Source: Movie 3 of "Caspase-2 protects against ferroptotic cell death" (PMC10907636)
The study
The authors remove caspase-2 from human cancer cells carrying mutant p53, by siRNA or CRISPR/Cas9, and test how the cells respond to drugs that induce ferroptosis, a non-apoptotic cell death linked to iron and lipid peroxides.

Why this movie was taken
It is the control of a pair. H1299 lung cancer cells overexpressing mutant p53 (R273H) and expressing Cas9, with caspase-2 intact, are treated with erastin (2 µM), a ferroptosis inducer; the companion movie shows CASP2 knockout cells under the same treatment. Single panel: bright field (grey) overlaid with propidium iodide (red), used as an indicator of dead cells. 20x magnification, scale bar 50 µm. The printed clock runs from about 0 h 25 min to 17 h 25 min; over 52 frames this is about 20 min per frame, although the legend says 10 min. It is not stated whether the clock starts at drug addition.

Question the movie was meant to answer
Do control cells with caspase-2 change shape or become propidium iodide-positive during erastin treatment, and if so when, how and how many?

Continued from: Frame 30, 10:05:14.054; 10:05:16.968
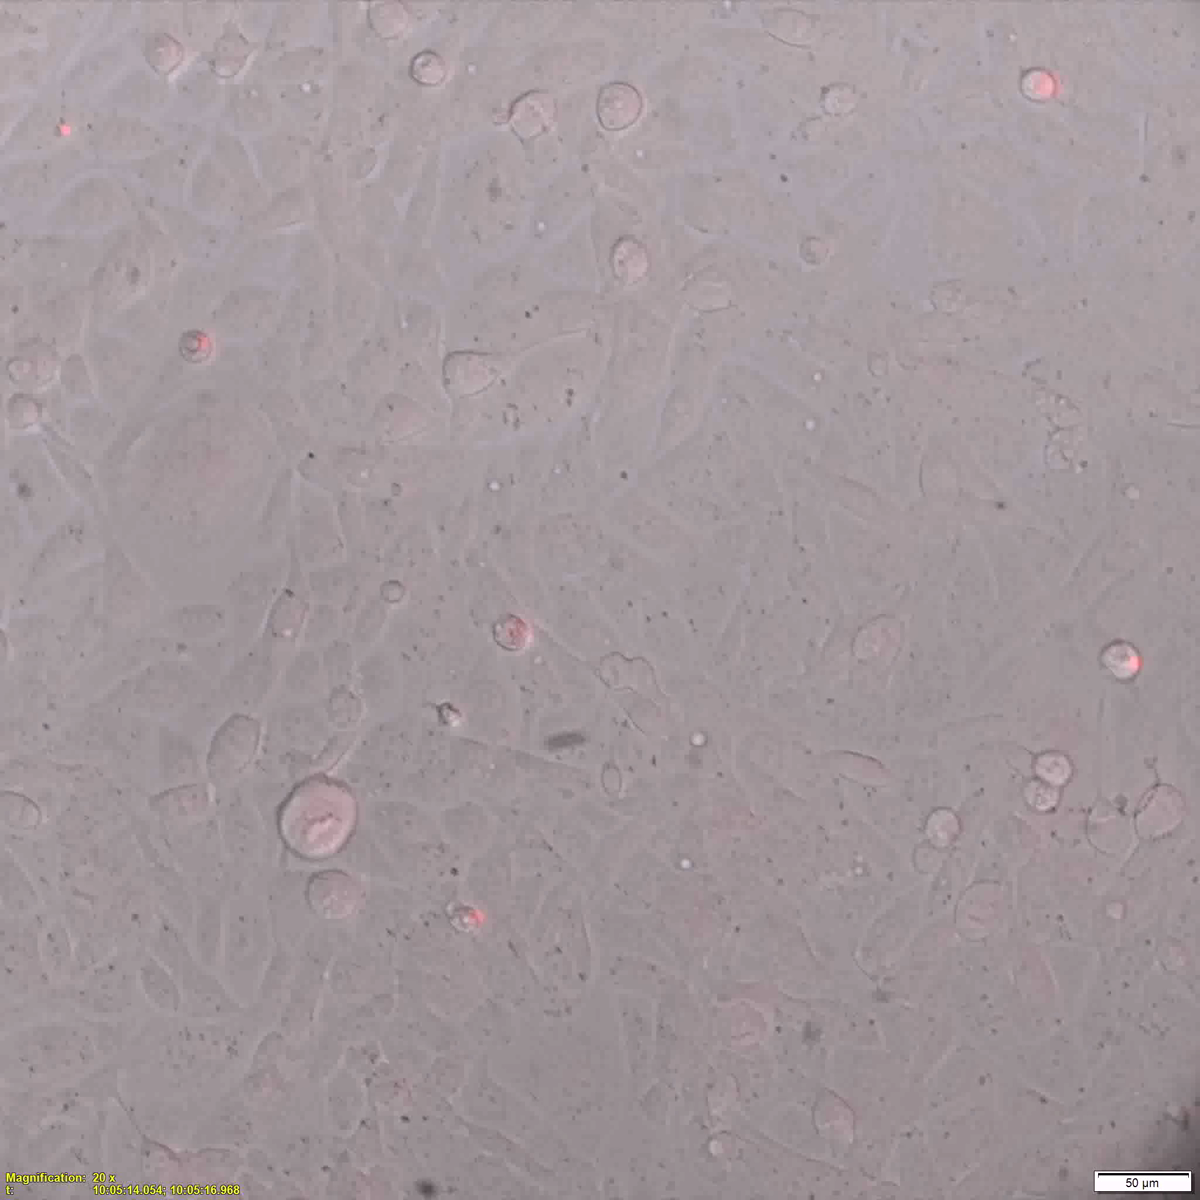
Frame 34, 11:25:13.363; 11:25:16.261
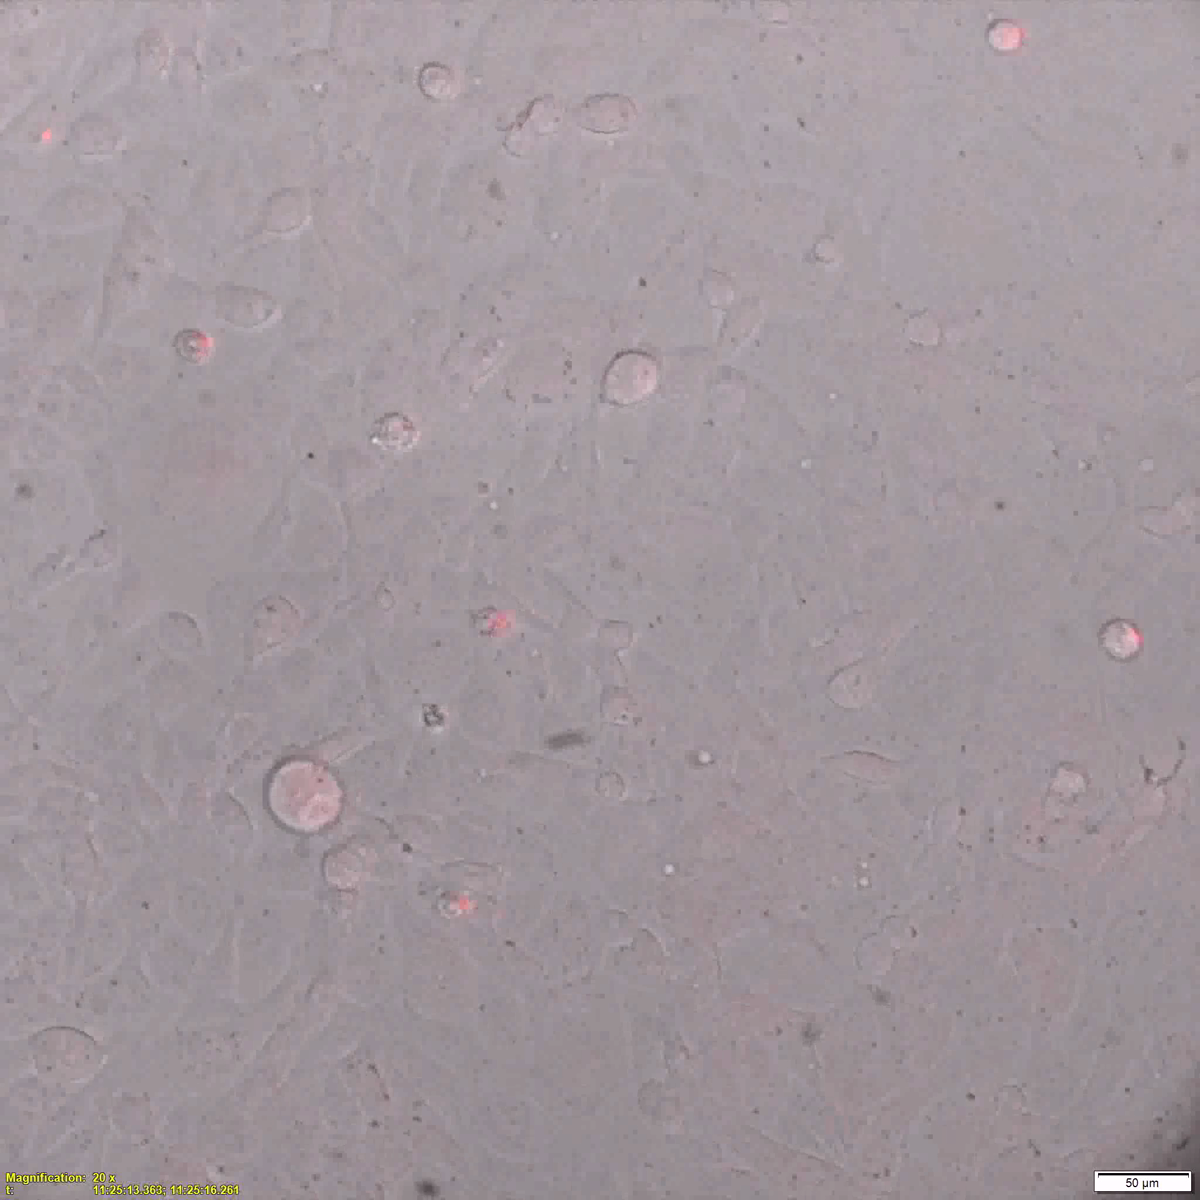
The giant cell in the lower left is probably held in mitosis: it stays a sphere about 40 µm across for another 80 min, while its internal line changes angle and then becomes a less distinct, patchy mass. A failure to align all its chromosomes could keep the spindle checkpoint active, though the chromosomes are unlabelled.

The round cell touching it shows that division can still proceed. It carries a plate-like line at 10:25, becomes a chain of bodies by 10:45, and is shortening into adjoining, spreading bodies by 11:25. Near the right edge, the two blistered daughters of the slow mitosis flatten by 10:25, so their blistering was not death. In the upper centre, a cell rounds to about 30 µm, probably entering mitosis.

In the upper left, the cell whose halves had rejoined after a slow division becomes a blistered, granular ball between 10:45 and 11:05 and stays so. This resembles apoptosis, perhaps a delayed result of failed cytokinesis, and by 11:25 it shows only a faint patch of propidium iodide. Clear staining remains in the same six bodies; the central corpse roughens, and its signal starts to rise at 11:25. Erastin has still not caused widespread membrane rupture.

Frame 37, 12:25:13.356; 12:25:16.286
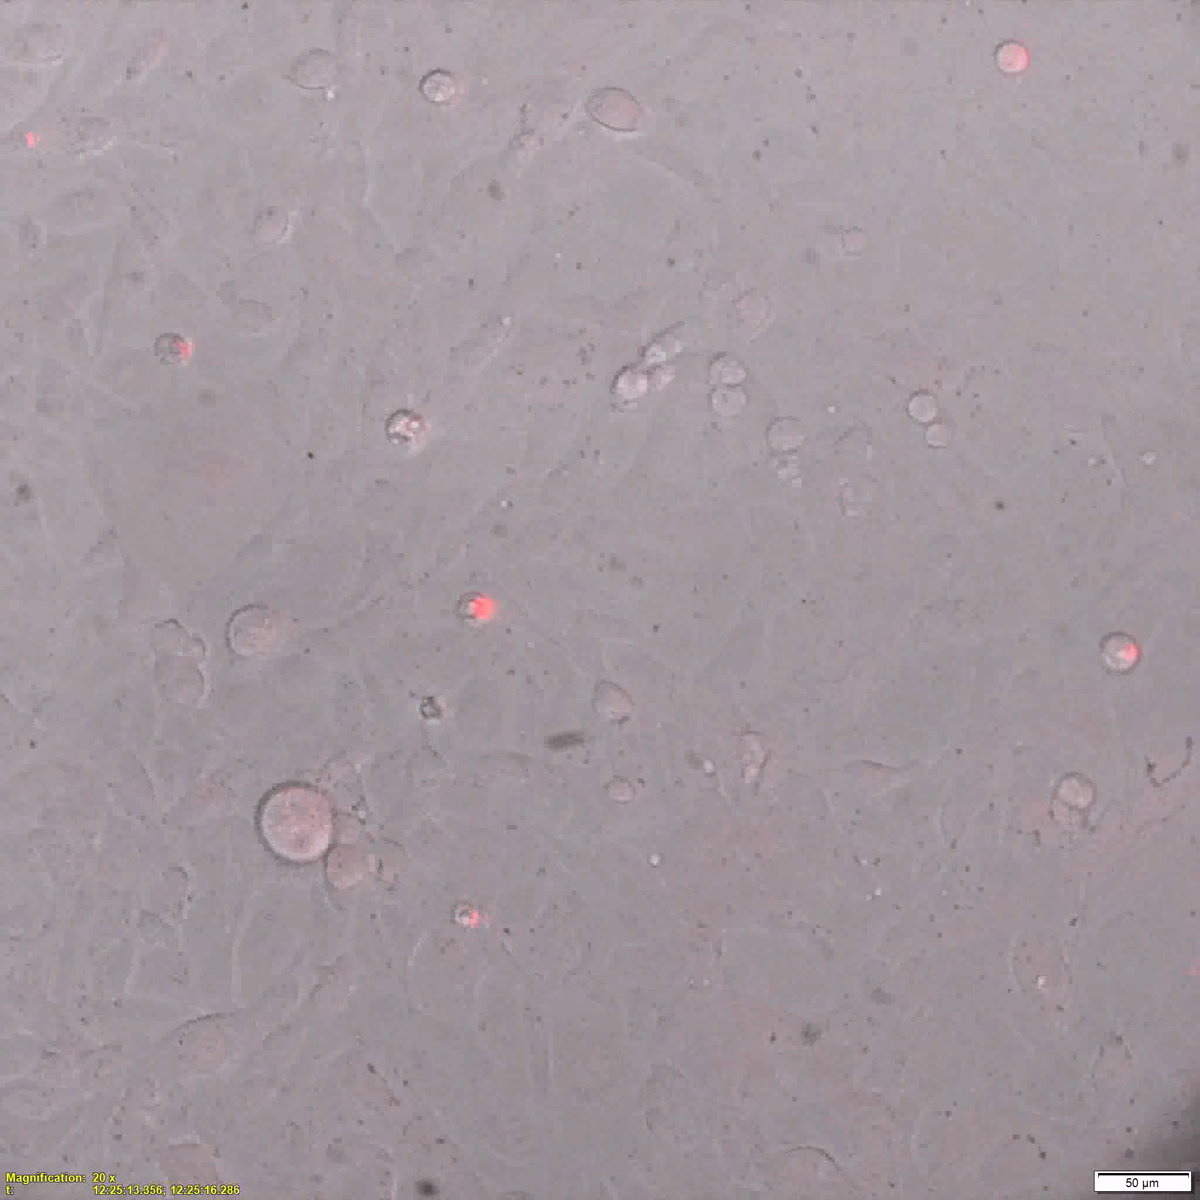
The sheet is still proliferating at 12:25, which argues that erastin has not yet exhausted lipid-peroxide defences in most cells. In the upper centre, the roughly 30 µm round cell indents by 11:45 and becomes three adjoining bodies by 12:05. This is probably a tripolar division: extra spindle poles could split the chromosomes three ways, although blebbing could also produce lobes. Beside it, two other rounded cells become touching pairs by 12:25, consistent with ordinary division. At the left, one cell forms a pair while its neighbour rounds up, probably entering mitosis.

The giant cell in the lower left stays spherical, now for over two hours, with a changing internal band, strengthening the case for mitotic arrest. The blistered ball in the upper left becomes more compact and keeps a faint, patchy propidium iodide signal, no stronger than the tint of the rounded giant, so its membrane may be only beginning to leak. That order fits apoptosis better than ferroptosis.

The central corpse roughly doubles its staining between 11:25 and 11:45, to nearly four times its 10:25 level, and stays bright. The other stained bodies hold steady, so focus is an unlikely cause; a late, larger breach of a cell that had only leaked is more probable. It was already weakly positive and condensed, so this is the completion of an earlier death.

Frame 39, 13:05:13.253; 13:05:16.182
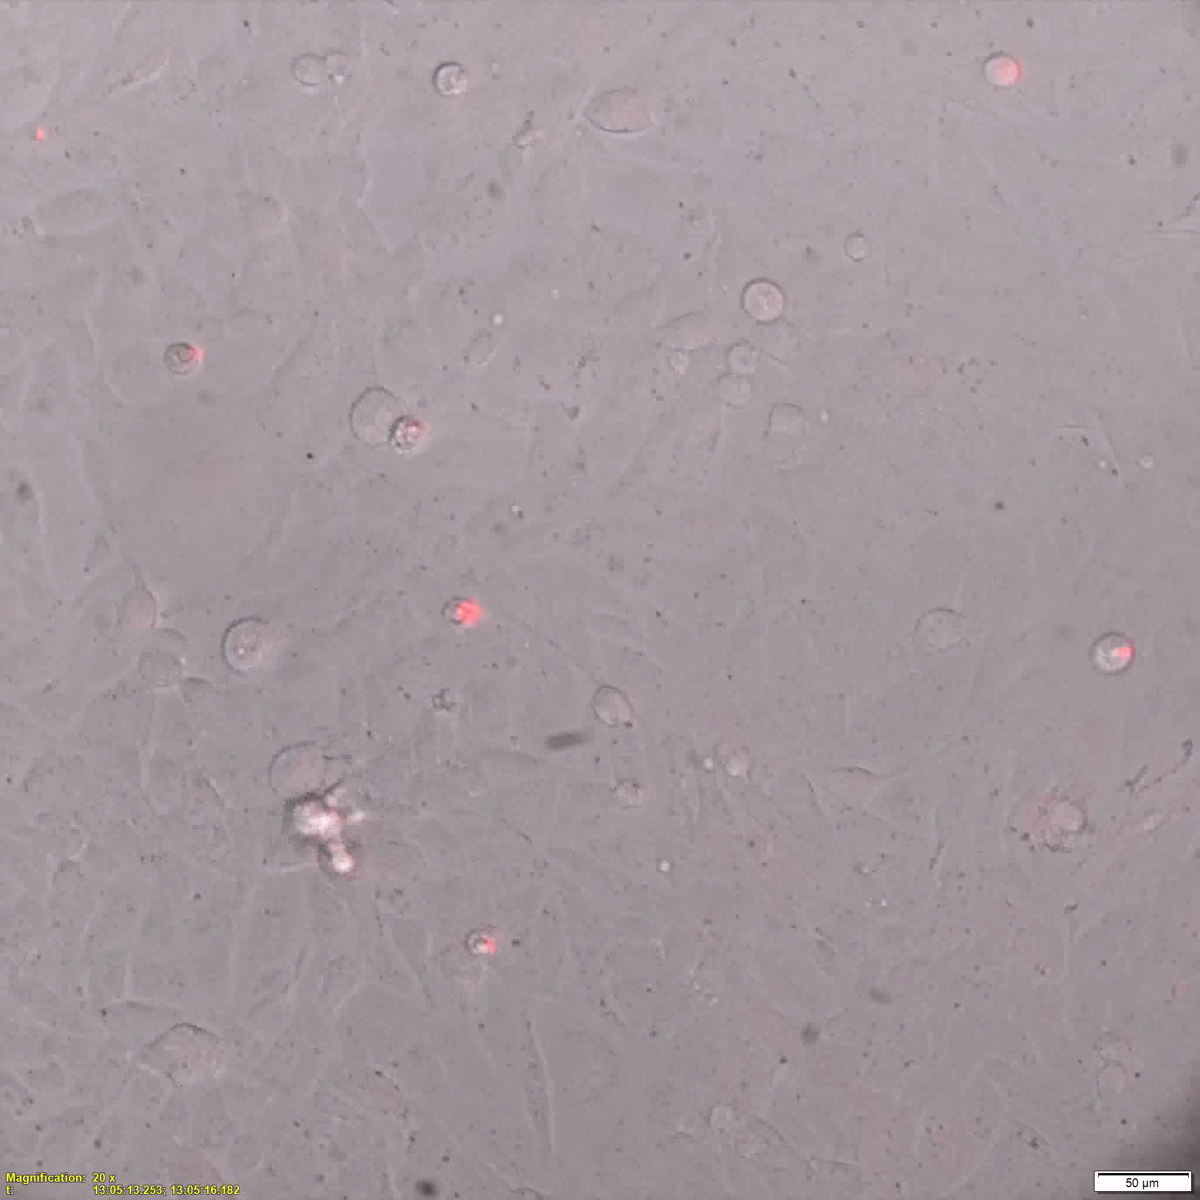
The giant cell in the lower left leaves its long rounded state abruptly. After hours as a sphere, it becomes an irregular, bright, multilobed mass by 12:45, and by 13:05 knobby lobes adjoin a smoother rounded body that may be a neighbour or part of the giant. Such cortical contraction fits either a failed or multipolar division or death after mitotic arrest. An earlier giant regained a single outline after similar blebbing, so this could still reverse. The lobes lack clear propidium iodide signal, so ferroptotic rupture is not shown.

Elsewhere, the sheet keeps dividing under erastin. Two of the three bodies in the upper centre flatten while the third stays small and granular, which favours an uneven tripolar division over death of the whole cell, and the neighbouring pairs also re-spread. A cell just above them rounds up with an irregular internal line, probably entering mitosis.

In the upper left, the shrunken ball that blistered at 11:05 now stains clearly with propidium iodide. This is the first cell seen to go from unstained to positive: it collapsed first, and its membrane became clearly permeable about two hours later, as apoptotic cells do in other work when no phagocyte removes them (PMC8720079). Another cell rounds up beside it, unstained.

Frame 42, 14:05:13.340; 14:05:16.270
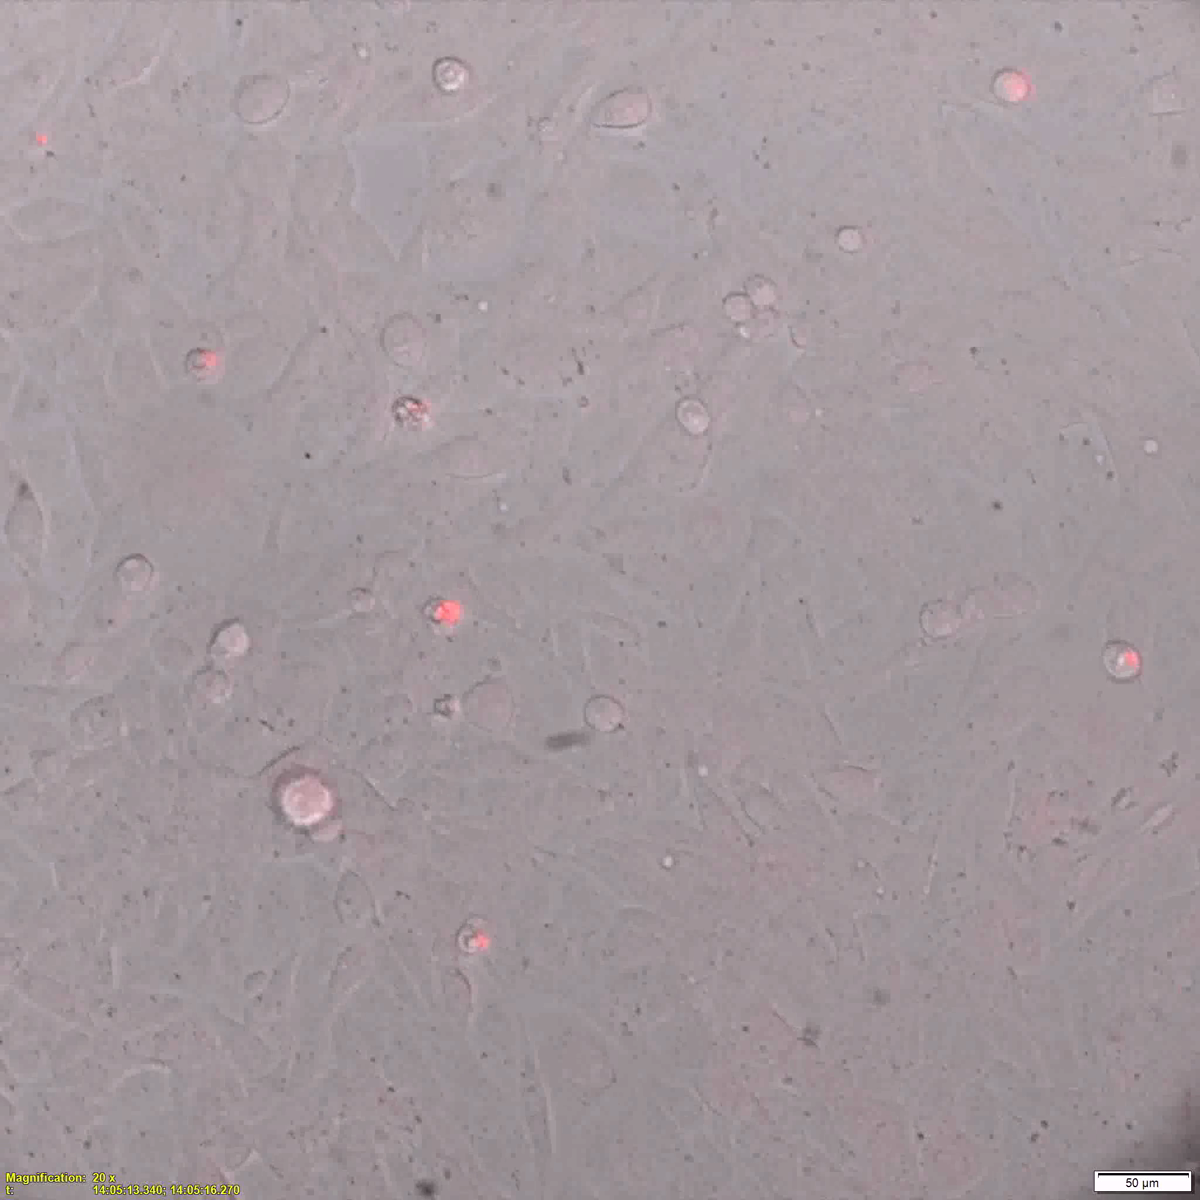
The giant cell in the lower left regains a smooth outline, so its violent lobing was at least partly reversible. By 13:25 its lobes have drawn into a bright ball, at 13:45 one small side body lies against it, and by 14:05 it is a compact sphere about 30 µm across. The adjoining smoother body flattens and extends a process, so it is either a living neighbour or one spread daughter. Failed or unequal cytokinesis is probable. Delayed death remains possible, but the sphere shows only pale tint, not clear propidium iodide staining.

The sheet keeps dividing under erastin. The round cell above the giant splits by 13:25; its daughters bleb, then smooth. The cell touching the newly stained corpse becomes several lobes and re-spreads within the hour. On the right, another becomes two bodies by 13:45. In the upper centre, the rounded cell also becomes two bodies by 13:45; a third, flatter cell against them was already there before the split, so this looks like ordinary division.

The upper-left corpse stains more strongly still, so its membrane is probably continuing to fail. No second cell becomes positive, so ferroptosis is still not spreading.

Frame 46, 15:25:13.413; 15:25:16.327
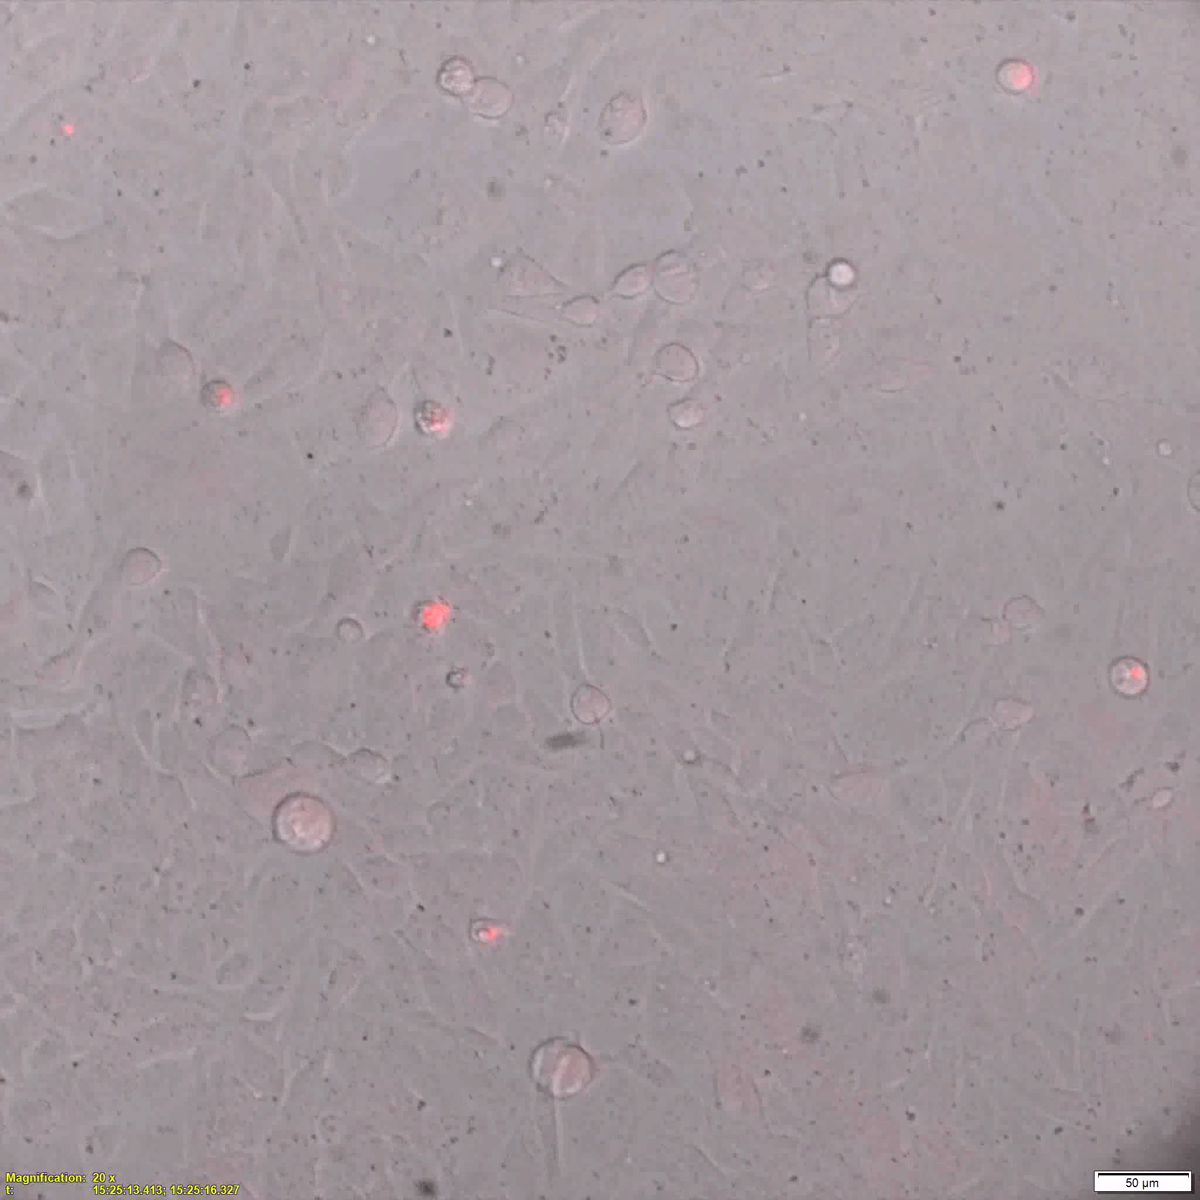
The cells keep completing mitosis under erastin, and still no new cell takes up clear propidium iodide. In the lower left, two cells each show a plate-like line at 14:25, probably aligned chromosomes, become touching pairs by 14:45, and then begin to re-spread. The pair above the giant also flattens, so its blebbing was compatible with survival, and the cluster in the upper centre loses its rounded outlines.

The giant remains a sphere about 30 µm across, without renewed blebbing. Its bright refraction gives way to a duller, granular texture, while a thin sheet lies beside it, either a neighbour or its spread daughter. Delayed re-spreading and slow degeneration both remain possible, but clear staining is absent.

Near the bottom, another large cell rounds up by 14:45, anchored by a thin retraction fibre. By 15:25 it contains bands consistent with a broad metaphase plate or separating chromosomes. Established corpses account for the clear staining, so membrane defences still hold in most cells.

